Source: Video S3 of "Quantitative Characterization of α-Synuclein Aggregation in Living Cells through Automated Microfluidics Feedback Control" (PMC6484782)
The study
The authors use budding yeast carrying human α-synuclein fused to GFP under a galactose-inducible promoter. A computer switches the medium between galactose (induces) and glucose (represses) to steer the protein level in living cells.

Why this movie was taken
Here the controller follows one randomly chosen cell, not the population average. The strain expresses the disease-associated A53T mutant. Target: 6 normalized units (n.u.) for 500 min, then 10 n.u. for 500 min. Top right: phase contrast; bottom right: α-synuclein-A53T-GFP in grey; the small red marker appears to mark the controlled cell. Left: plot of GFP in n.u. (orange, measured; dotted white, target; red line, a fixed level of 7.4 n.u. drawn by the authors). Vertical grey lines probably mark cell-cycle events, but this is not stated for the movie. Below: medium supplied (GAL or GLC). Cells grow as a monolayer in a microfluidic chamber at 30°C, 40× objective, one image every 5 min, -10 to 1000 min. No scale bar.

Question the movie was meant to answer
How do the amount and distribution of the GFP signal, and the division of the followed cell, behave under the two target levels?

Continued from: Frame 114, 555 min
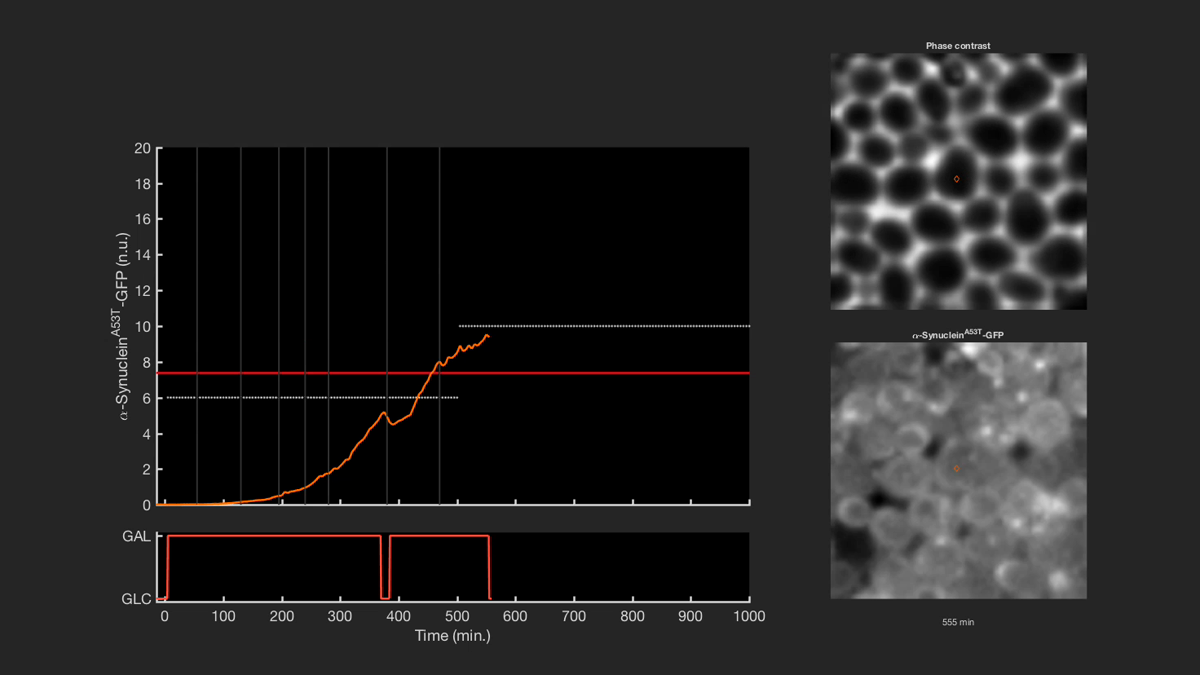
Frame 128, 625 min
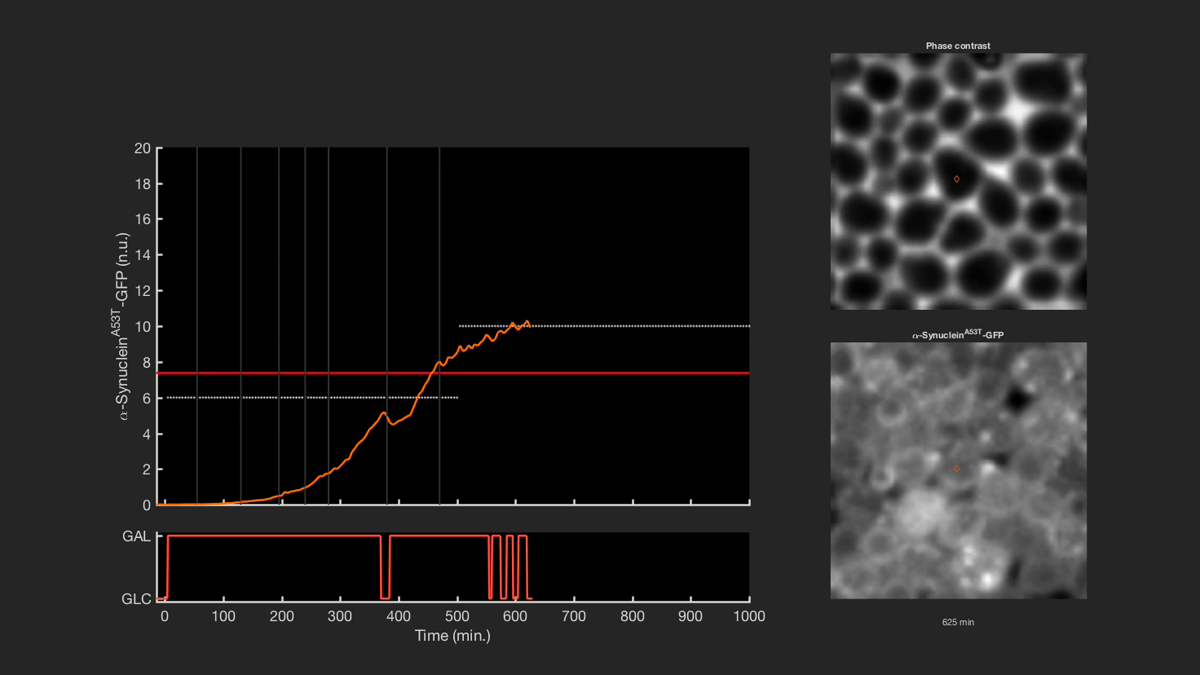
The followed cell has reached its 10 n.u. target, where α-synuclein-A53T-GFP synthesis now roughly balances dilution and degradation. Its level climbs from about 9.5 to 10 n.u. by 595 min and then holds near 10.2. The controller alternates galactose with glucose in pulses of roughly 5-15 min. Existing mRNA, translation and GFP maturation probably smooth these pulses, so the cell responds to the average dose.

About 155 min have now passed since the last line. I previously thought the 90-100 min rhythm continued; this gap points to a longer delay, if no event was missed. The cell still broadens and becomes tapered, while smaller neighbours enlarge, so growth has not stopped. α-Synuclein toxicity, crowding or repeated sugar switching could all slow division.

The followed cell still shows no convincing focus: the bright spot beside it at 625 min lies over a gap between cells. A large cell below, displaced from closer by, shows several puncta at 615 and 625 min, so susceptibility remains uneven.

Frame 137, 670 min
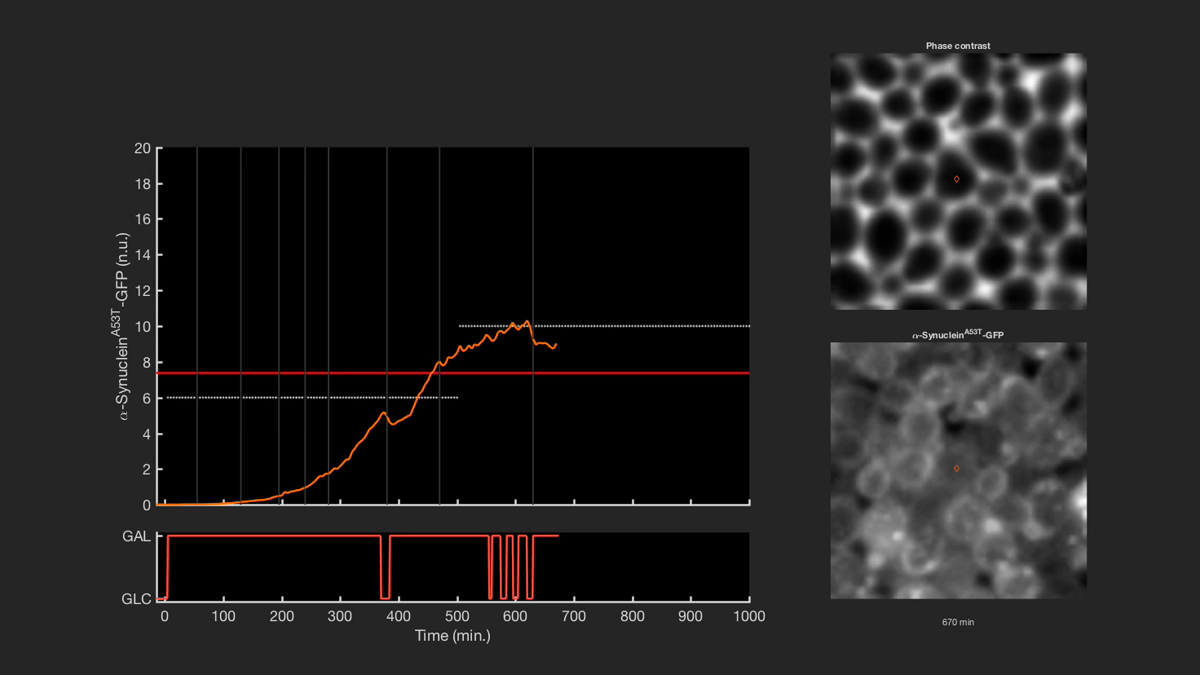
The followed cell appears to start a new budding cycle, and its α-synuclein-A53T-GFP falls below target. A line near 630 min ends a gap of about 160 min, the longest so far, strengthening the case for slower cycling while showing that budding was not blocked. Small, pale cells appear on its lower side from about 635 min and beside it from about 645; either could be its new bud, though both also touch neighbours.

The level drops from about 10.2 to 9 n.u. within roughly 15 min, too abrupt for growth dilution alone. The fall starts just before the line, as near 380 min, so a bud that has barely emerged cannot have taken the missing protein. A redrawn cell outline or stray light that has moved away is more likely; the glucose pulse just before may add a little.

The controller returns galactose near 630 min, but the signal stays around 8.8-9 n.u. through 670 min, consistent with delayed synthesis and maturation. The followed cell still lacks a convincing focus; a transient bright spot above it lies at a neighbour's edge. Rims remain clear in several neighbours.

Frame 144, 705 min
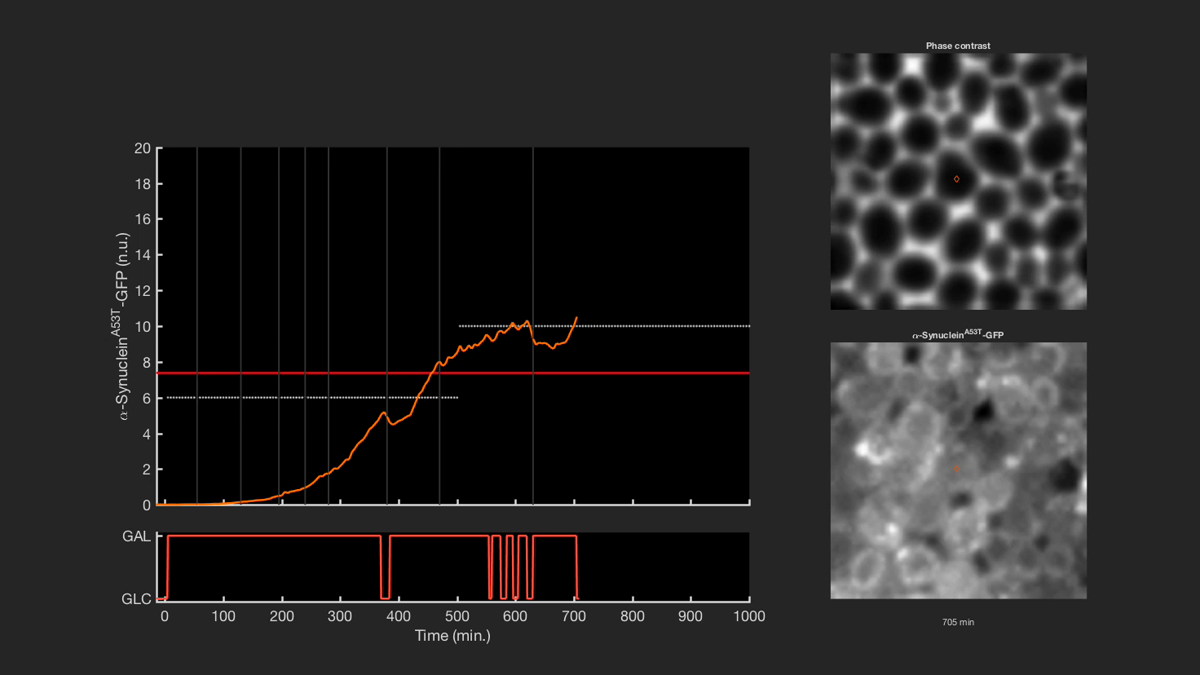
The followed cell's α-synuclein-A53T-GFP recovers past its target after more than an hour of galactose. The level stays near 9 n.u. until about 685 min, then rises to about 10.5 by 705, when the controller returns to glucose. The delay fits slow transcription, translation and GFP maturation. The last rise, about 0.07 n.u. per minute, matches the fastest earlier climb, near 430 min, so renewed synthesis could account for it, though light from brighter neighbours may contribute. No line has appeared for about 75 min, well within the previous 160 min gap. The cell still shows no convincing focus.

A nearby cell's edge gains a bright patch that strengthens from about 690 to 705 min. This could be an early inclusion or, as seen before, a budding site; it lies too near a cell contact to decide. The neighbour above holds small puncta in dim cytoplasm. Farther out, a cell with granular phase contrast coincides with a dark GFP area, so it has probably died or lysed, though α-synuclein toxicity is unproven as the cause.

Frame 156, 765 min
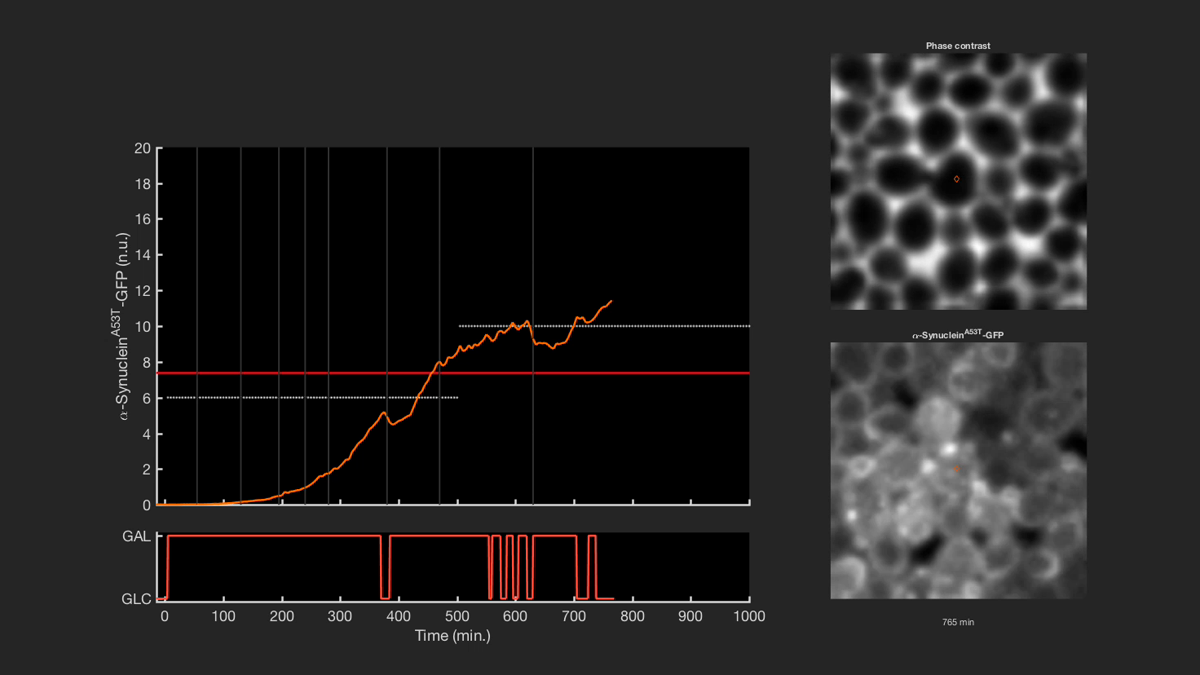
The followed cell now overshoots its target, because shutting the promoter does not quickly stop α-synuclein-A53T-GFP from accumulating. Its level dips only from about 10.5 to 10.2 n.u. during glucose, then climbs to about 11.4 by 765 min, although galactose returned only briefly at about 725-740 min. Residual mRNA and maturing GFP from the long galactose pulse probably feed the rise. Slow division may add to it by limiting dilution: no new line has appeared for about 135 min. A small, pale cell below it could be a bud, but its parent is unclear.

Two bright spots flank the followed cell by 765 min, but both lie near contacts with neighbours, so I cannot assign them to it; their light could also inflate its measurement. A large cell farther out keeps a small interior punctum inside a clear rim throughout, a convincing inclusion or vesicle cluster alongside membrane-bound protein. The large cell touching the followed one stays dim, so expression remains uneven under shared medium.

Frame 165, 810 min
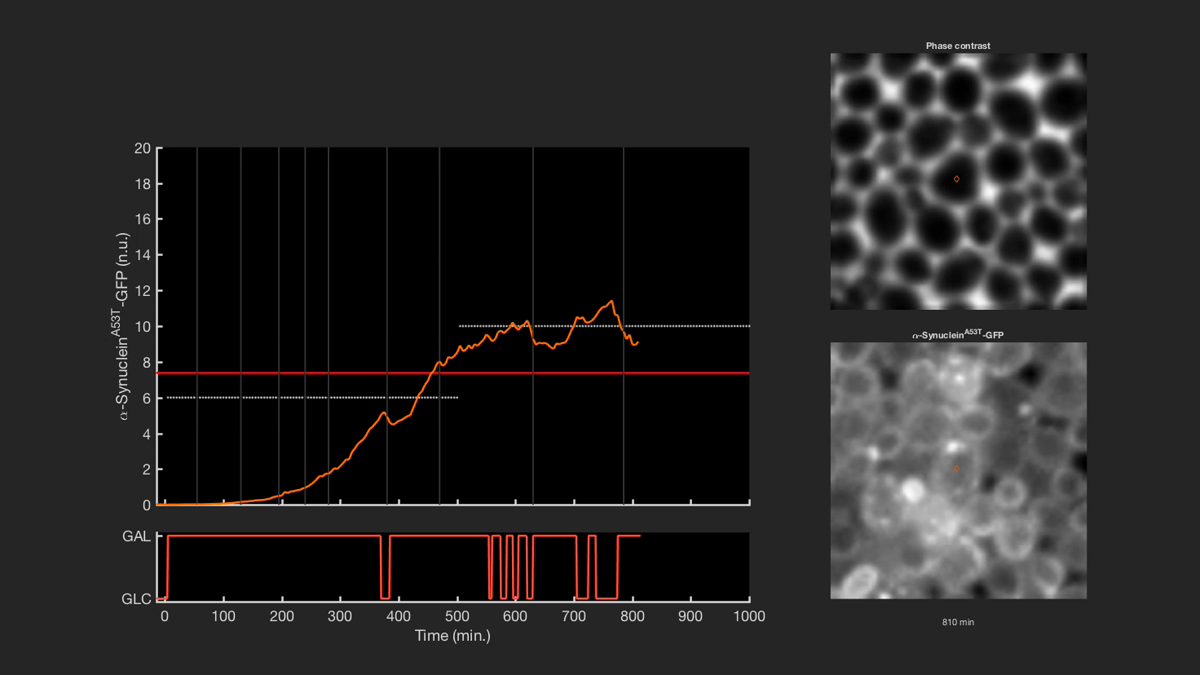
The followed cell sheds its overshoot: its α-synuclein-A53T-GFP falls from about 11.4 to 9 n.u. by 800 min and then holds there. The fall starts by 770 min, before a new line near 785, so a bud that has not yet grown cannot explain it. Delayed repression from the preceding 35 min of glucose probably contributes, and the bright neighbour drifting away may remove stray light. Galactose returned near 775 min and should take time to act. The 155 min gap since the last line matches the previous one, suggesting slow but continuing budding; small pale cells lie beside the cell by 785-800 min, but I cannot assign them.

A bright spot stays at the followed cell's upper edge throughout, even as that neighbour leaves, and several fainter spots sit along its rim at about 780-805 min. I could not assign the bright spot before; it now looks more like this cell's first plausible focus, although a small rimmed cell nearby by 790 min leaves a budding site possible.

The departing neighbour develops more distinct internal puncta by 790-810 min, suggesting fresh inclusions or clustered vesicles at high expression.

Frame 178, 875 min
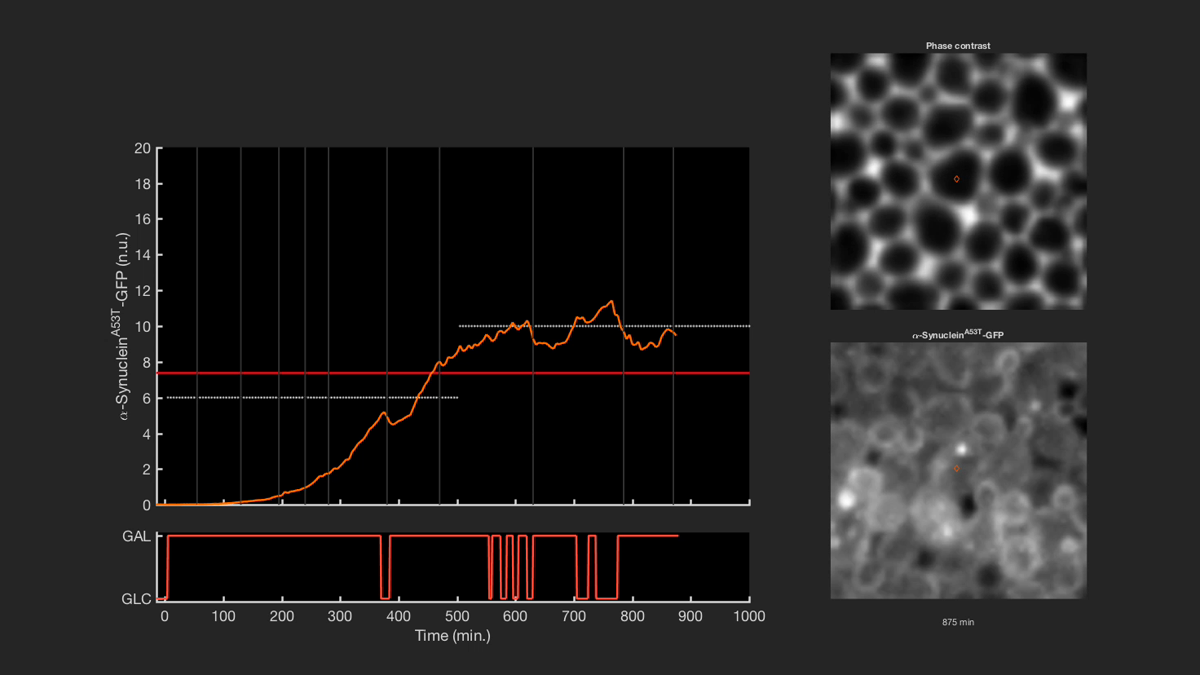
The followed cell now probably holds a genuine α-synuclein-A53T-GFP focus and still appears to bud. The compact spot stays just inside its upper edge throughout, while neighbours shift around it and no bud visibly grows at that site. A budding site was my main alternative; persistence for at least an hour makes an inclusion or vesicle cluster more likely, though overlap with a neighbour's edge is not fully excluded.

A new line near 870 min comes only about 85 min after the last, with a small pale cell beside the lower flank by 870-875, away from the focus. My picture of cycles settling near 155 min therefore looks too simple: if lines mark budding, timing is variable and this focus does not prevent it.

Galactose stays on, yet the level wavers around 8.7-9.1 n.u. until about 845, rises to about 9.8 by 860, then slips to 9.5. The slip begins before the new line, so the bud cannot be its only cause. Recovery from repression probably delays synthesis, while growth offsets it. The punctate neighbour drifts away, so its fate is unknown.

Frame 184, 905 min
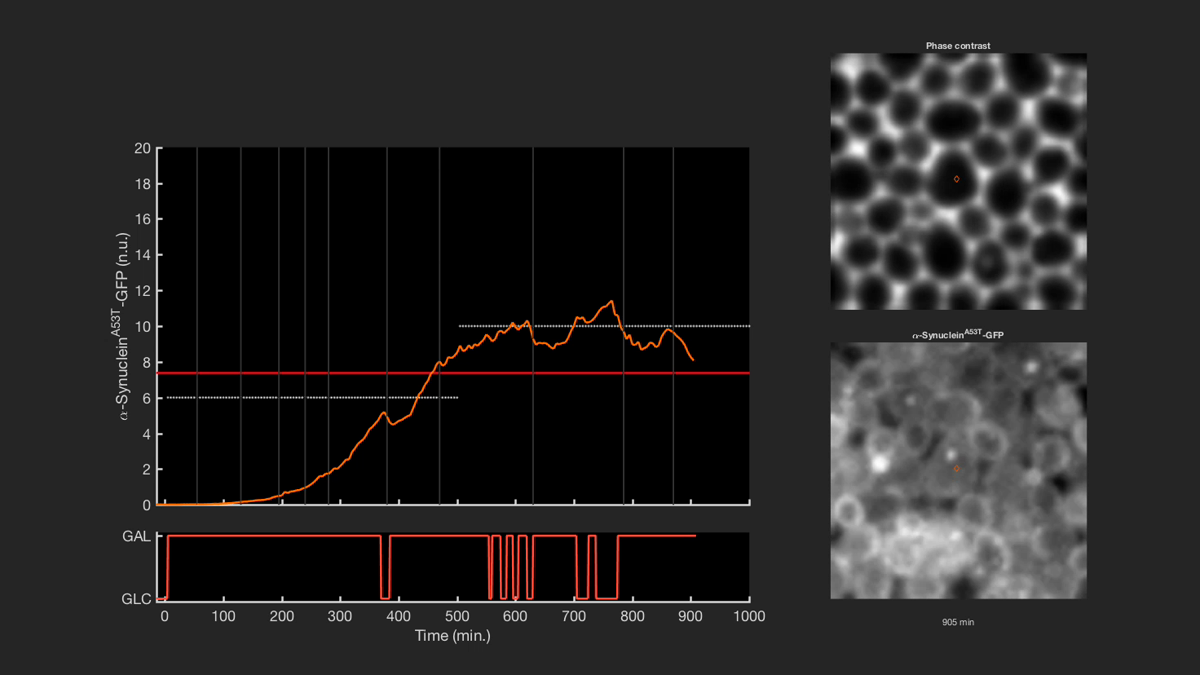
The followed cell loses α-synuclein-A53T-GFP even though its promoter should be on: the level falls steadily from about 9.5 to 8 n.u., after more than two hours of continuous galactose. I had explained the weak response as slow recovery from repression, but that now looks insufficient. The cell's own outline changes by only a few percent, so its own enlargement dilutes little. A small rimmed cell on its lower side, first seen near 875 min, grows during the fall. If it is this cell's bud, new cytoplasm flowing there would draw protein away gradually, which fits the smooth decline better than a sudden loss. Weaker synthesis or bright neighbours drifting away may also contribute.

The compact spot stays near the cell's upper edge throughout, further supporting a persistent inclusion or vesicle cluster; its apparent dimming may reflect focus or display scaling.

Another small rimmed neighbour brightens at one edge from about 890 min, either a new focus or a budding site. A cell below develops a pale interior in phase by 900 min but keeps its GFP rim, so stress or a vacuole change is possible, while lysis is not shown.

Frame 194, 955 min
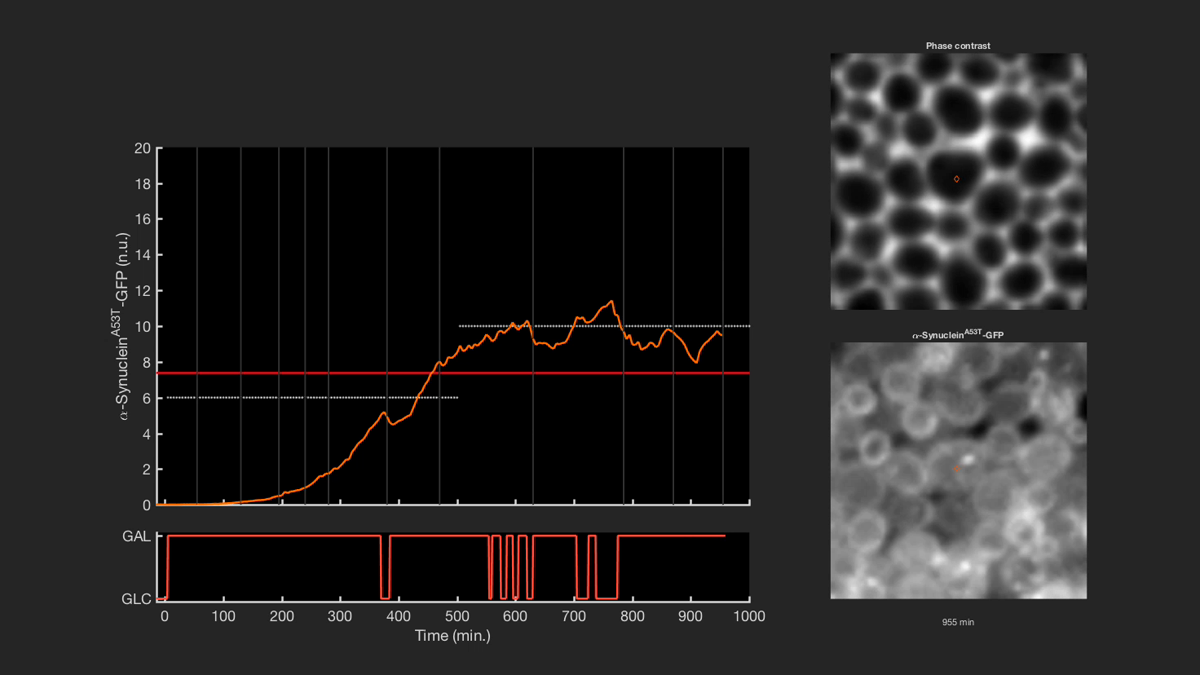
The followed cell makes α-synuclein-A53T-GFP faster than it loses it again: its level bottoms near 8 n.u. at about 910 min, then climbs to about 9.7 by 945. Galactose never changes, so the earlier fall did not need a lasting loss of synthesis. The recovery fits protein made between rounds of bud growth, though shifts in outline, stray light or variable transcription could also have caused the swing.

The focus persists throughout and moves from one side of the cell's upper half to the other while staying inside its outline. The cell itself turns and changes shape at the same time, so the focus may be carried by the cell rather than travel within it. Either way it moves with this cell, which argues further against a neighbour's edge and supports an inclusion or vesicle cluster. By 940-955 min it looks elongated, perhaps two adjoining foci.

A line near 955 min again comes about 85 min after the last, and the level has begun to dip, to about 9.4 n.u. If lines mark budding, the cell now buds steadily with its focus, faster than its earlier 155 min gaps. It has become broad and angular, with a small cell below it of uncertain parentage.

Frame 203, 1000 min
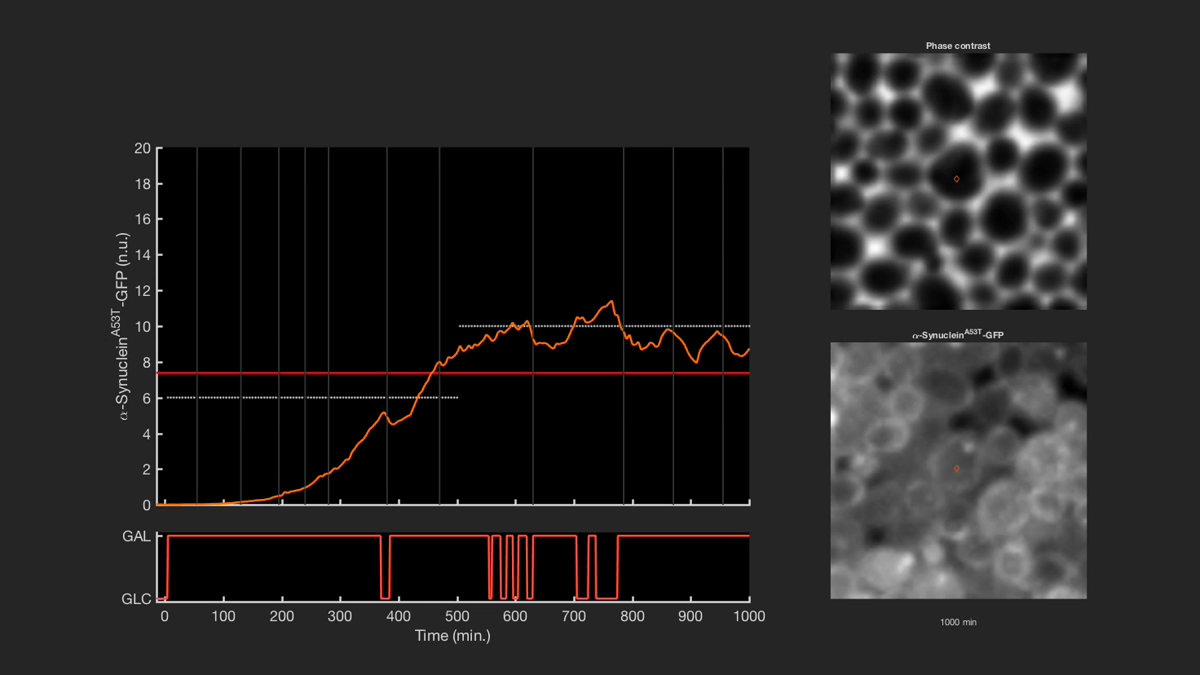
The followed cell ends the movie still carrying its α-synuclein-A53T-GFP focus. The spot stays inside its upper edge through 1000 min, fainter after about 975 while the cell's membrane rim becomes clearer. It has therefore lasted nearly four hours, with new budding lines near 785, 870 and 955 min, and no small neighbour visibly takes it. That fits an inclusion or vesicle cluster kept by the mother, though one focal plane cannot tell which.

The level falls again under uninterrupted galactose, sliding from about 9.4 to 8.3 n.u. by 985 min before turning up to about 8.7. Drops now accompany the lines near 380, 630, 785, 870 and 955 min, but each begins 5-20 min before its line. Loss to the newly emerging bud therefore cannot start them. A change in synthesis late in the cycle, growth of the previous daughter or a redrawn outline remain possible.

The cell ends above the presumed threshold but below 10 n.u. It stays intact, covering roughly 40-50% more area than at the start, with irregular cycles. Neither the higher dose nor the focus visibly stopped budding, though crowding and sugar switching leave the cause of the slower cycles unproven.

